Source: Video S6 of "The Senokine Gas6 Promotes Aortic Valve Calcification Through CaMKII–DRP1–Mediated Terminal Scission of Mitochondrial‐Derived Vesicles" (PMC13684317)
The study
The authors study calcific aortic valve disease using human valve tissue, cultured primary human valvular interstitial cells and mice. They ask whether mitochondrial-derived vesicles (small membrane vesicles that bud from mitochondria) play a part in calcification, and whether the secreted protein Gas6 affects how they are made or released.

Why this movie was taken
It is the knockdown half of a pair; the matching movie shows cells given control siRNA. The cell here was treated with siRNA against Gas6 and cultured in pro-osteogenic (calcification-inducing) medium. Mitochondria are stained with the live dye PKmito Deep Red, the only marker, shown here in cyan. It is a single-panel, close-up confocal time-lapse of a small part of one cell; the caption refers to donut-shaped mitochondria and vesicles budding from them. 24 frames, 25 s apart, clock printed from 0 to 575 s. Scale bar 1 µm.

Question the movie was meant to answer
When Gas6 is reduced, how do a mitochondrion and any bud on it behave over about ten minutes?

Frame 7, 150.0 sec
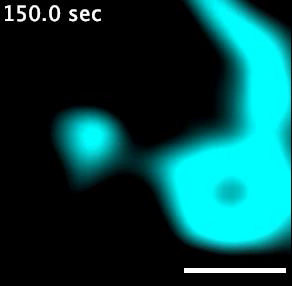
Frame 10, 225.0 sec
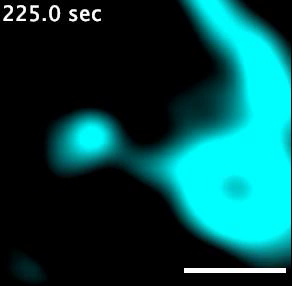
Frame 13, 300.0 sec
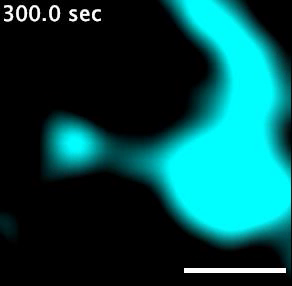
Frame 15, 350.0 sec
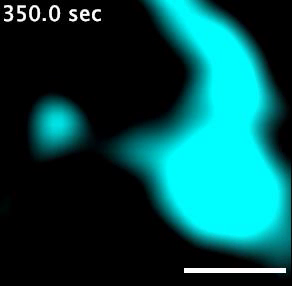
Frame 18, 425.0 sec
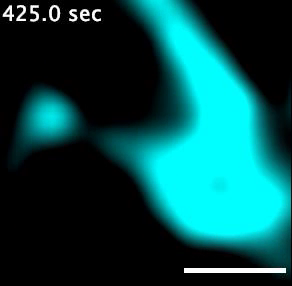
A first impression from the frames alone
Dye in the neck rises and falls even when the neck's length barely changes. The notes mostly explain neck thinning as elastic stretch. Read by eye against the scale bar, the distance from bud core to lobe centre is almost the same at 225 and 250 s (about 1.5 µm), yet the neck fades at 250 s. It is also almost the same at 525 and 550 s (about 1.8 µm), yet the neck refills. Stretch therefore cannot be the only driver. Inference: matrix or inner membrane may move between bud and stalk (pearling-like flow), or a local constriction may tighten and relax. The plain alternative is the neck moving in and out of the focal plane. Thick-neck times (175, 225, 275-300, 375, 450 and 550 s) recur every 50-100 s, close to the sampling limit, so no rhythm can be claimed.

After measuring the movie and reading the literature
Stalled mitochondrial bud's neck narrows and refills
In one mitochondrion of one cell treated to reduce Gas6, the thin stalk holding a bud repeatedly dims and recovers, almost always because the bud moves away and comes back, with a smaller leftover change in width whose cause is untested.

The paper says that cells with less Gas6 make buds on donut mitochondria that fail to pinch off and hang by long necks. The first reader noticed the neck fading and refilling and argued that stretch cannot be the only driver.

The decisive test, true neck length in three dimensions, cannot be run from these files. What can be measured mostly supports stretch.

The fading and refilling are real in this one bud. The faintest point between bud and lobe swings from 158 to 39 to 133 within 50 s, reaches 0 at 400 s and is back at 53 by 450 s. The display is saturated and black-clipped in all 24 frames, so a gap means only 'below the display floor'.

Length does not stay out of it. The neck dims as the bud moves away and brightens as it returns in 15 of 18 steps by one distance measure and 17 of 18 by the other. One of the two cited pairs holds (225-250 s); in the other the bud came 0.13 µm closer to the body edge.

Something smaller is left over. Video S7 rebuilds the same mitochondrion from z-stacks. Its 19 shapes match S6 only at a four-frame offset, where 3D neck width and 2D signal agree at 0.89, which argues against the neck simply leaving focus. The agreement survives removal of four projected lengths and time (0.61, p 0.007). But at matched edge gap six of seven states have similar widths and one, at 300 s, is the outlier. Both movies come from one recording, and a neck tilted in depth could hide real stretch. So the remainder is seen; its cause is untested.

Flow of dye between bud and neck predicts opposite changes. None were found. Constriction remains possible but has no marker.

In one other independent movie, with DRP1 blocked, necks also fade and return, mostly with distance. The control and overexpression movies were only viewed, so nothing here shows that Gas6 matters for this behaviour.

Repetitive, reversible inner-compartment constriction that increases when DRP1 is inhibited is known, as are tubules that stretch and retract and reversible pearling from red dyes under laser light. My searches found no time course of a stalled bud's neck; the source figures could not be opened. This is one organelle, a new site for a known kind of behaviour, and largely explained by stretch. Practical notes: the S7 clock does not fit its siGas6 half, and a gap such as that at 400 s should not be scored as release.

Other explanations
1) Focus alone: S6 plane type is not stated. Against: 3D neck width rises and falls with the S6 signal (19 matched points, rho 0.89). About 7% as sole cause; depth tilt altering apparent length as a contributor 40%.
2) Pearling-like flow between bud and neck: predicts the bud loses signal when the neck gains. Not seen: full bud disc +0.52 (frames 8-24) and +0.25 (frames 15-24), 3D bud diameter -0.03; half-disc facing away from the neck +0.36 and +0.23, neither significant. Bud partly saturated, so weak evidence against. About 6%.
3) Local constriction that tightens and relaxes: fits the remainder and PMC5472732; no marker. About 15%.
4) Red-dye, laser-induced reversible pearling (PMC11853634): laser dose here not given. About 10% contribution.
5) Bleaching: bud signal falls over the movie but bleaching cannot refill a neck.
6) Display clipping: turns fades into gaps, but cannot make matched 3D width changes.

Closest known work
Nearest: PMC5472732 (passages opened): spontaneous, repetitive, reversible constriction of the inner mitochondrial compartment, increased by DRP1 inhibition. Same: reversible thinning of a matrix signal with fission impaired. Differs: along tubules in neurons and other cells, not a bud neck. What is left as new: only the site, the neck of one bud on a donut mitochondrion after Gas6 knockdown.
PMC10998583 (passages opened): pulled mitochondrial tubules stretch, then break or retract; DRP1/MFF loss reduces breaking. Same: stretched tether, optional scission. Differs: optogenetic force and outer-membrane label.
PMC11853634 (passages opened): reversible laser-induced pearling with red dyes in fibroblasts with reduced fission. Differs: whole network pearls.
PMC13627768 (review, passages opened): live imaging is needed to tell a continuous neck from completed scission.
PMC13684317 (source, passages opened): tethering only.
PMC7478960, PMC11371665: found, not opened.

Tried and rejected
Silhouette overlay of S7 on S6 with the S7 bar taken as 1 µm did not fit; time-series matching over six lags used instead; a multi-scale overlay gave no output. Path length below a brightness threshold was computed but discarded as it depends on neck brightness. Bud-neck exchange was tested three ways and not found. Rhythm not tested: 25-s sampling is too coarse. S9: distance vs neck -0.90 (right-hand bud, 19 frames) and -0.52 (left bud, 25 frames); lobe centres there are automatic and rough, and the right-hand object may not be one bud throughout.

